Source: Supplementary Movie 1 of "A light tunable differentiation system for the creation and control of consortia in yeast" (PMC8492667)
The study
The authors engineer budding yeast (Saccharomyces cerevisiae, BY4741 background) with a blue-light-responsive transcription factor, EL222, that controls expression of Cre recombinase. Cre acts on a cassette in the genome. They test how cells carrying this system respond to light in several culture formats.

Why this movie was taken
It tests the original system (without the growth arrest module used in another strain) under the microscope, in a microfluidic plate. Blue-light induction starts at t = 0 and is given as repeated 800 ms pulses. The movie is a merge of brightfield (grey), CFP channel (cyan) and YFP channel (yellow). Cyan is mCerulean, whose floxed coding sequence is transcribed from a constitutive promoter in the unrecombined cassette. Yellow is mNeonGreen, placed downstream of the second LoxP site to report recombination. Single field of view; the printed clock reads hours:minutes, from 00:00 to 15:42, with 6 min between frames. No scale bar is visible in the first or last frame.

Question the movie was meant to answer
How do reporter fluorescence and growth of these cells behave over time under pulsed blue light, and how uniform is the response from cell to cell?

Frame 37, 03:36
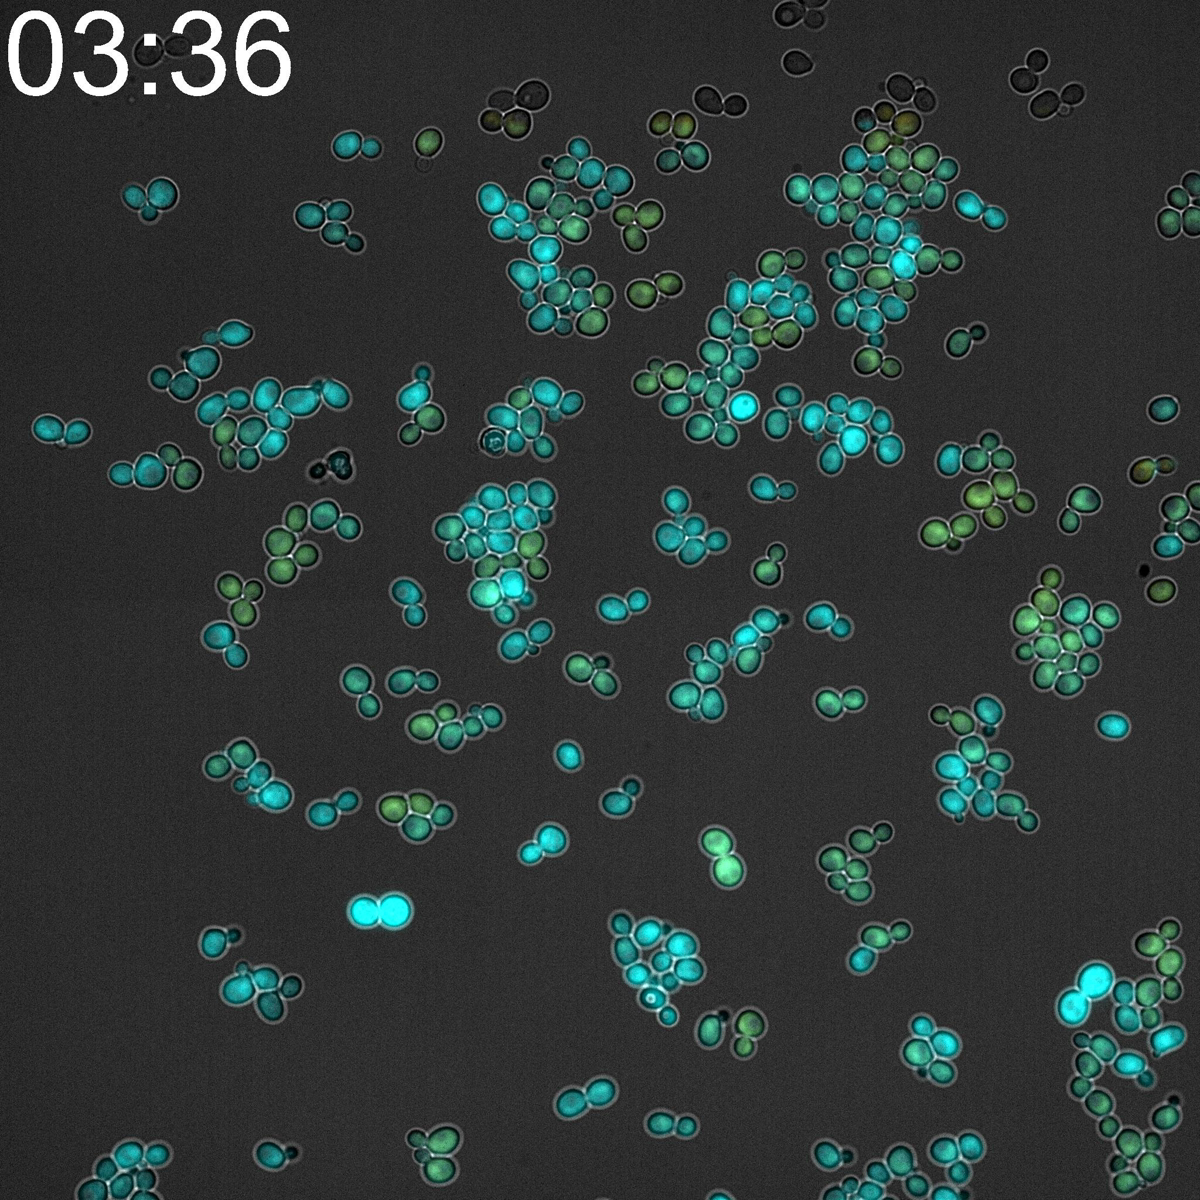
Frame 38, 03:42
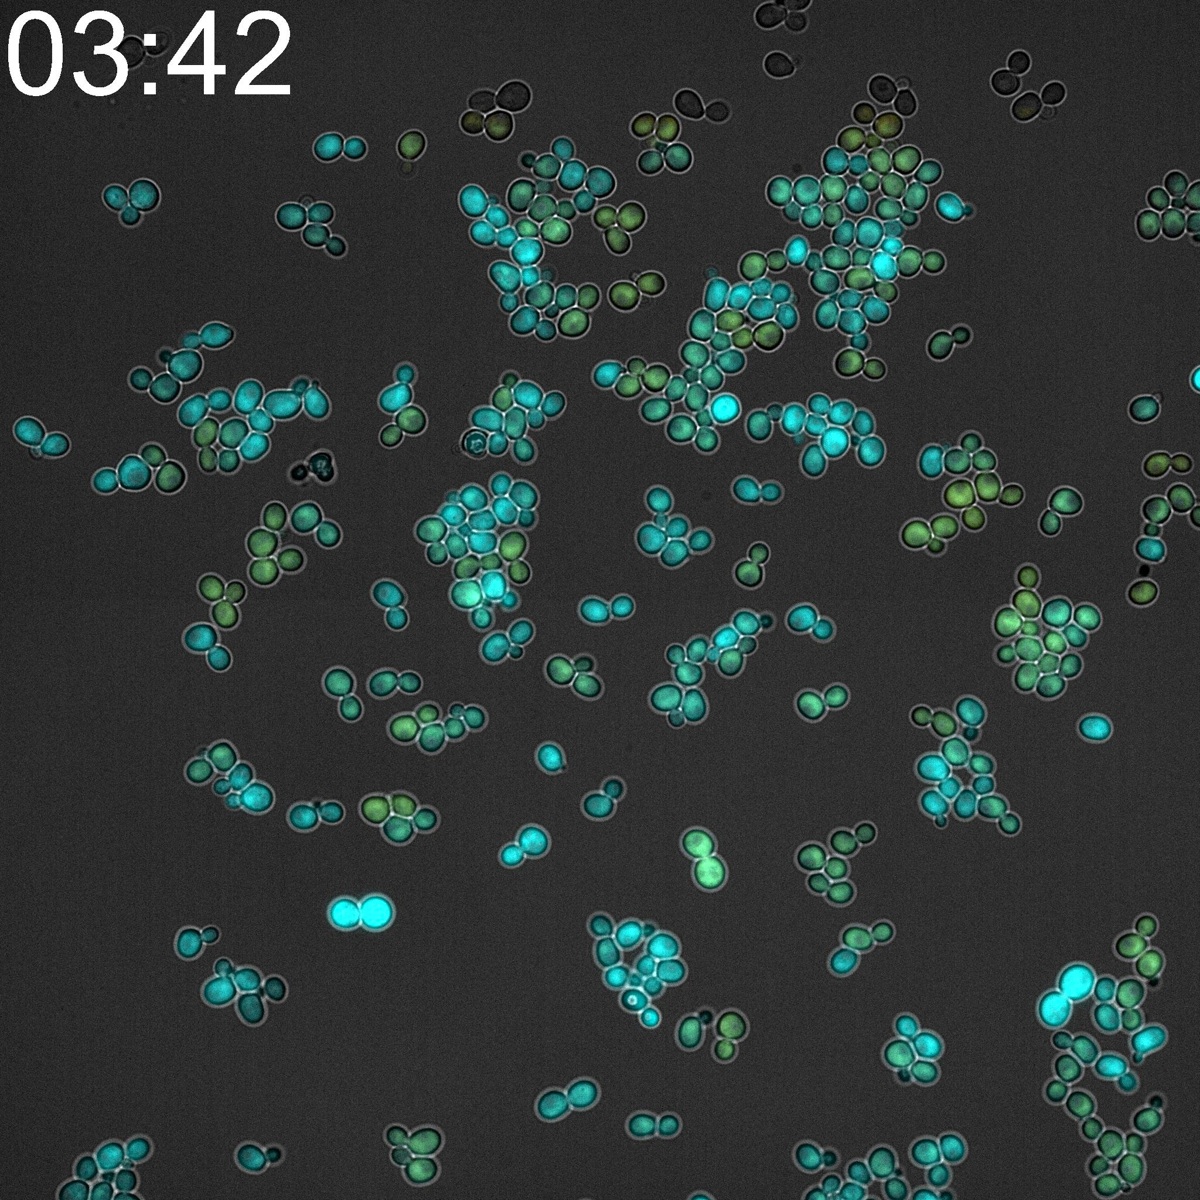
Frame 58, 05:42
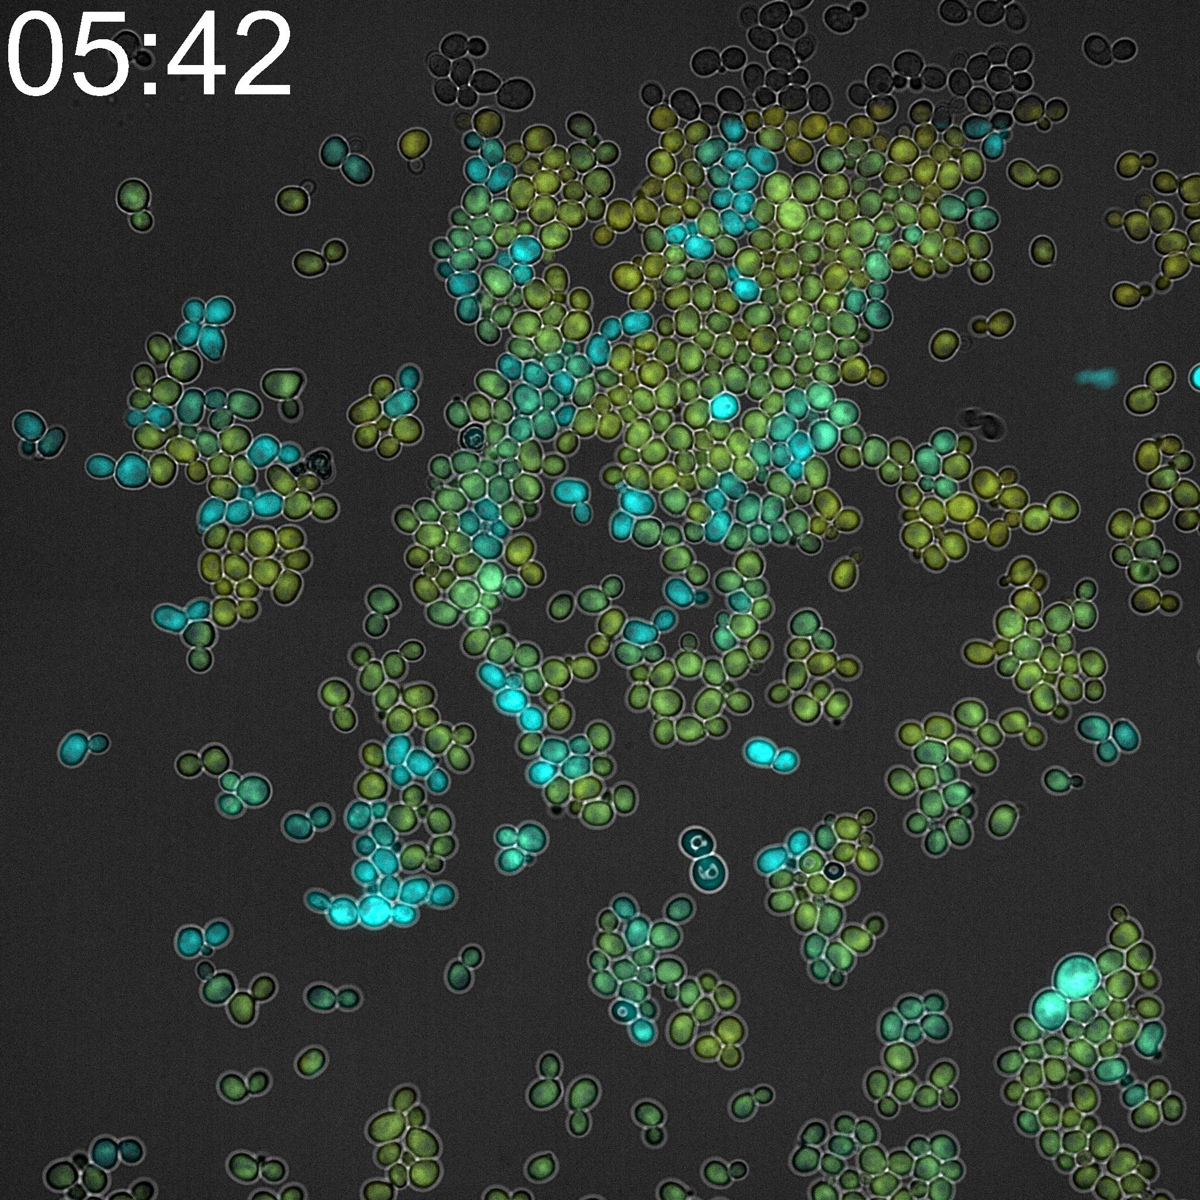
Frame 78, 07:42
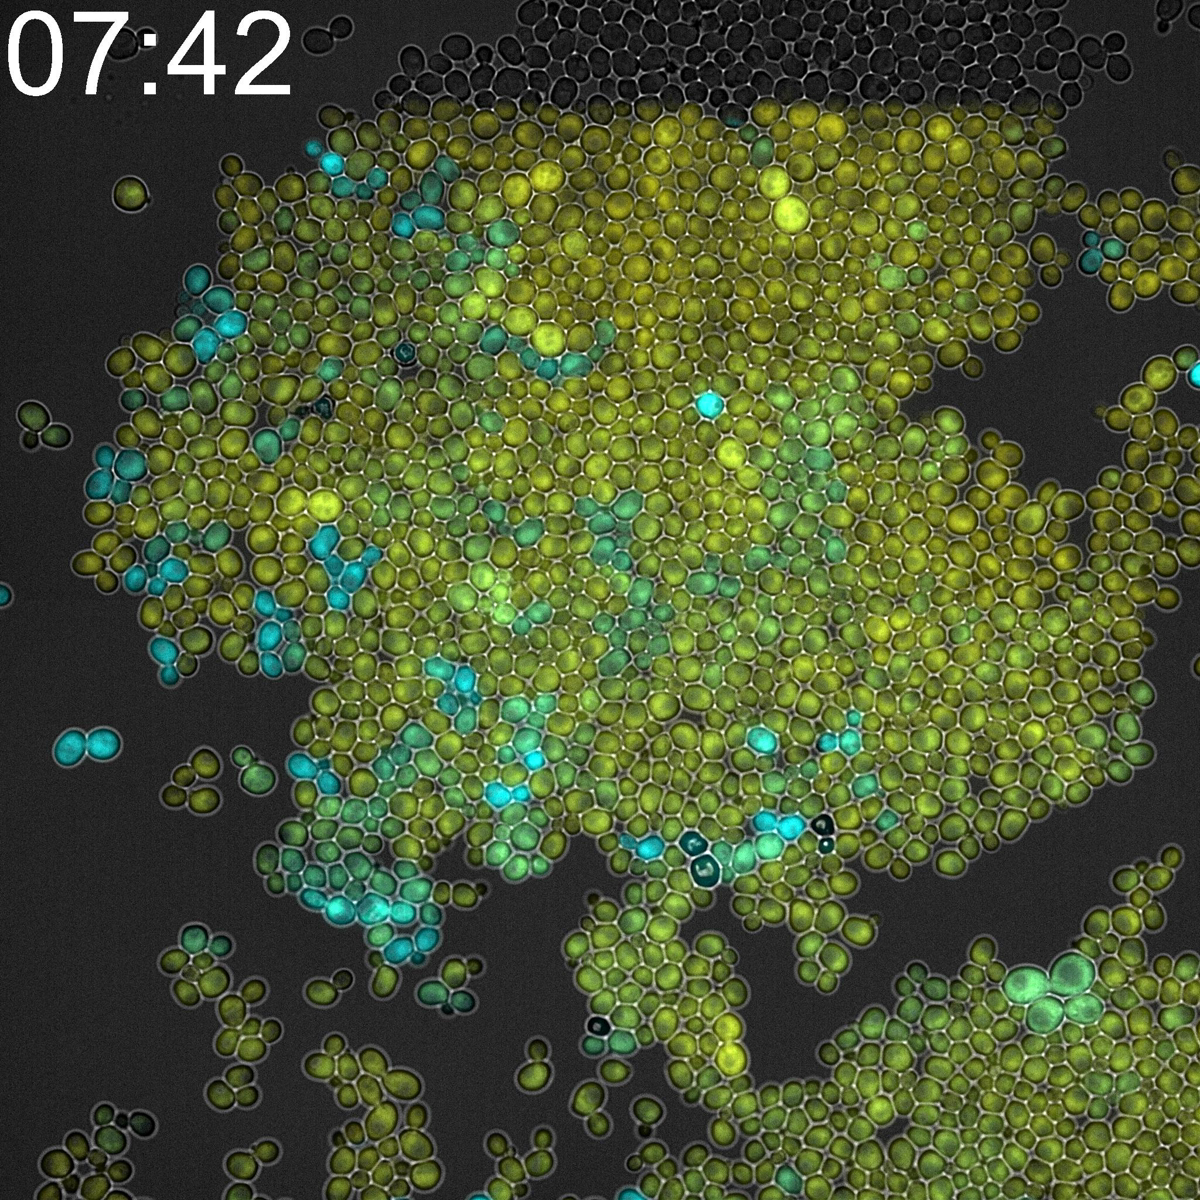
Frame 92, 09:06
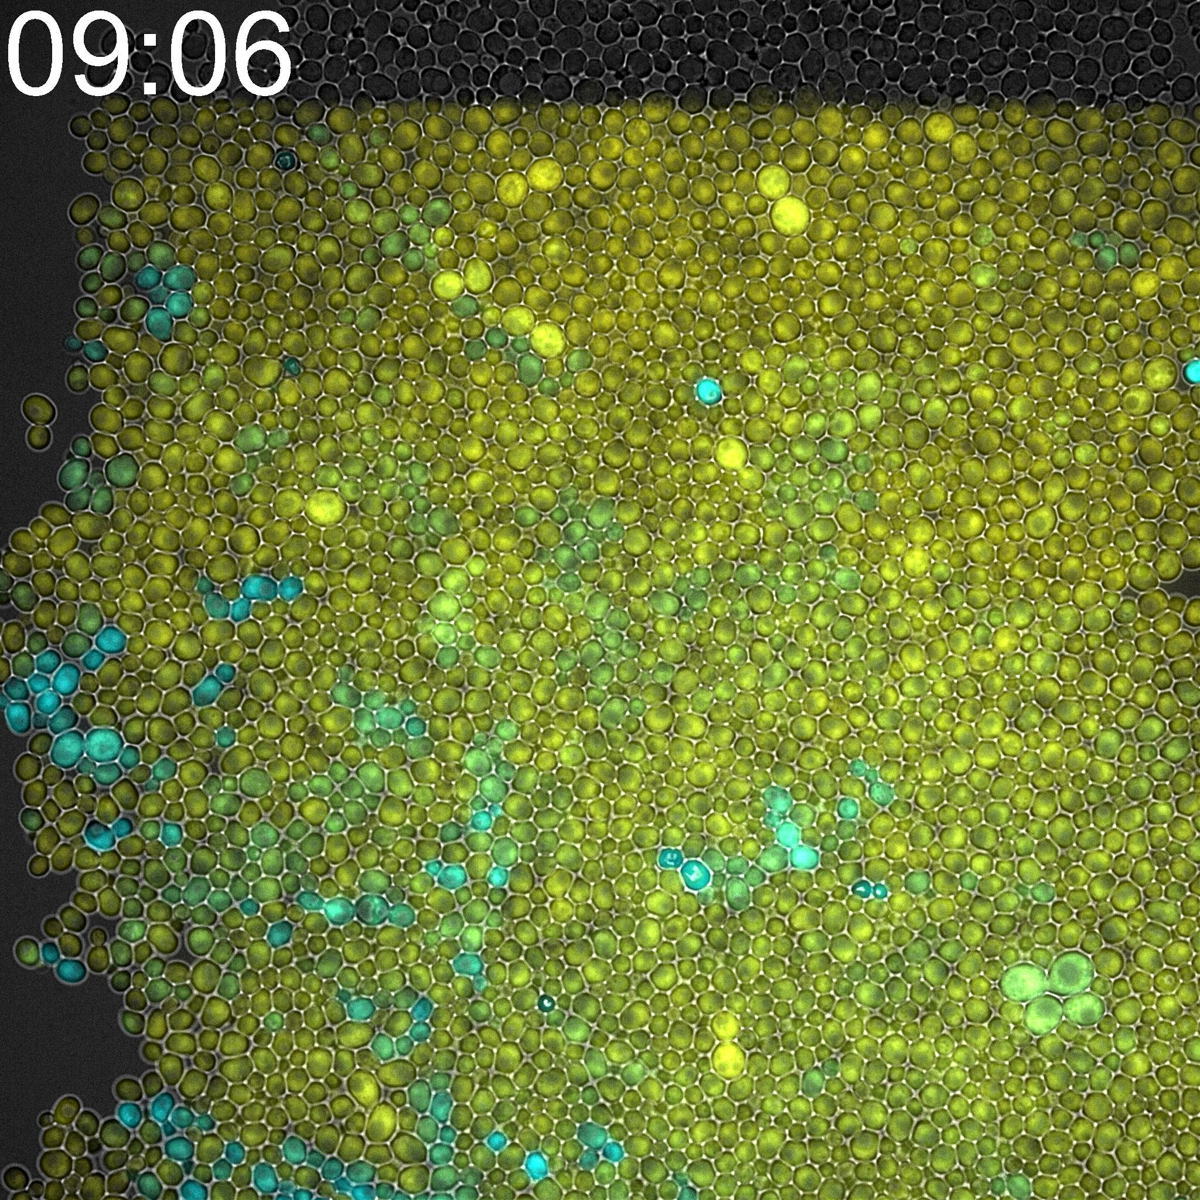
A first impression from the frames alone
Some late converters are newcomers to the field, so part of the asynchrony may be arrival time and light dose rather than a slow-switching cell state. Seen: a very bright mCerulean cell absent at 04:00 is present alone in open medium at 04:24. It buds and forms a small mCerulean-rich group, and its apparent descendants take on a mixed reporter state only about 07:36 to 08:30. A second bright mCerulean cell appears against a neighbouring colony by 05:18 and also seeds late-mixed cells. Residents nearby were already mixed or mNeonGreen-rich at 03:36 to 05:42. The newcomers look about as bright in mCerulean as cells at 00:00, while most residents had dimmed. Established: EL222 drives transcription only while it receives light. Inference: cells carried in from outside the illuminated area would start their induction clock on arrival. Roughly 3 to 4 h from arrival to visible mixing is slow but within the broad spread of residents. This is simpler than an inherited slow state and would bias any measure of cell-to-cell uniformity.

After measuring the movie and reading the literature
Some late-switching yeast are newcomers to the light
In one field of light-switched yeast, 23 uncoloured-switch cells that drifted into view between 3 and 6.4 hours later changed colour later than cells already there, as if they had received less earlier light, although where they came from was not seen and some original cells were just as late.

What cannot be shown comes first: no newcomer was followed from an unlit place into the light, the share of late cells owed to newcomers could not be measured because a lineage trace failed its control, and only one field was available.

The cells carry a recombination switch turned on by blue light through EL222, so judging how evenly they respond assumes that all were lit for the same time. The first reader saw two late-switching groups founded by cells that were not there before. Both arrivals are real. One appears alone at 04:18, fully cyan, 62 px from any cell mask in the previous frame, and its mother cell turns at 07:24. The other lands as a cyan pair at 05:12.

Arrivals are common: 114 by frame 92. Of 46 arriving masks between 03:54 and 06:24, 23 were fully converted, 23 unconverted and none between. Flow thus carries cells with ample light history as well as cells that have not yet responded.

Of 23 tracked unconverted arrivals between 03:00 and 06:24, 13 were seen to convert where founders of the same clock time predict 24.5 (z=-3.4). A fairer comparison, with all unconverted cells already in the field including daughters, gives z of -2.4 to -3.4. On the better-lit side it is -1.85 to -3.0, the weakest short of significance. The supplement says fluorescence imaging itself induces EL222, and live cells above a sharp line give no fluorescence, so unlit neighbours exist at least on that side.

Several measurements narrow the interpretation. The clock does not start strictly at arrival: on the better-lit side about one hour of earlier light fits best and none is rejected. Arrivals before 02:00 show no delay (n=8), and those between 02:00 and 03:48 no significant one. Newcomers are no brighter in cyan than unconverted residents. Founders vary widely by themselves, with 6 of 87 observed onsets after 05:54, including a pair member present throughout, which partly meets the reader's own refutation. Founders on the left switch about an hour later. Slow cells being displaced more easily is not excluded.

The paper pools all segmented cells here (Fig. 1d,e, Supplementary Fig. 6) but reports flow carrying buds out of light patterns (Supplementary Note 6). Its finding that over 99% switch within 8 h is not threatened. This is a caution about timing in flow chambers, not new biology. Scoring the other fields by time since entry, or trapping cells, would decide it.

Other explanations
1. Relocated residents, lifted from a lit colony and re-settled. For: half of the arrivals in frames 40-65 (23 of 46) are already converted, so lit cells do move; unconverted arrivals are no brighter than unconverted residents; the best-fit 1 h of earlier light is not zero. Against: they wait longer than unconverted non-arrivals. Flow transport is documented by the authors. About 20% as the main cause.
2. Slow or stressed cells are more readily displaced, or settling itself delays expression. For: newcomer 1 resembles the saturated founder pair that barely budded until about 04:00 and converted after 7 h. Against: newcomer 1 buds within a few frames. Not excluded and not tested directly. About 20%.
3. Position-dependent dose. Founder onset is later on the left (rho=-0.36, p=0.0007, n=87; medians 4.1 h at x<250, 3.0 h at x>800), where the confluent sheet is also dimmer; three of the four slowest arrivals' positions and waits (4.1-5.8 h) fall at x<240. It is a real separate contributor, but does not remove the delay.
4. Inherited slow state in resident lineages. Not tested; the late founders leave room for it.
5. Tracking error. 10 of 23 arrivals were lost before conversion. Eight tracks, four of them arrivals, were followed correctly by eye. Some undetected arrivals remain among the non-arrivals, which would weaken rather than create the difference.

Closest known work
Nearest opened: PMC8492667 (source), which reports flow moving cells across a light pattern's border. New here: the 23 timed unconverted arrivals in the uniformly pulsed experiment and their later conversion.
PMC9033843 (MicroMator, opened): same platform, same plate type, an EL222-Cre strain. All cells entering a target zone are targeted, and tails of the recombination readout are put down to tracking errors and a few non-recombining cells. Same: cells enter an illuminated zone late, by design. Differs: in the passages read, no comparison of entry time with switching time.
PMC4065030 (ALCATRAS, abstract only): flow removes daughters from traps; no optogenetic clock.
PMC7997657 (LiCre, abstract only): light-induced Cre in yeast; nothing on immigration in the abstract.
Four searches on flow, immigration or illumination footprint found no report of this confound; weak evidence of absence.

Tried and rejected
Backward lineage tracing at 05:54: rejected, since it labelled 70% of converted cells as arrivals (82% of unconverted), mostly broken links; so the share of the late tail due to newcomers is unknown. Matching arrivals to cells lost in the previous frame: rejected, a plausible match nearly always exists. Cyan brightness as a marker of unlit origin: came out against (p=0.91). Strict start of the clock at arrival: came out against with the left side excluded (z about 3). Delay for arrivals of frames 2-20: none seen (n=8). First segmentation merged cells and was replaced. Peak-following tracker crashed, not used. Movie 2 as control: unsuitable.

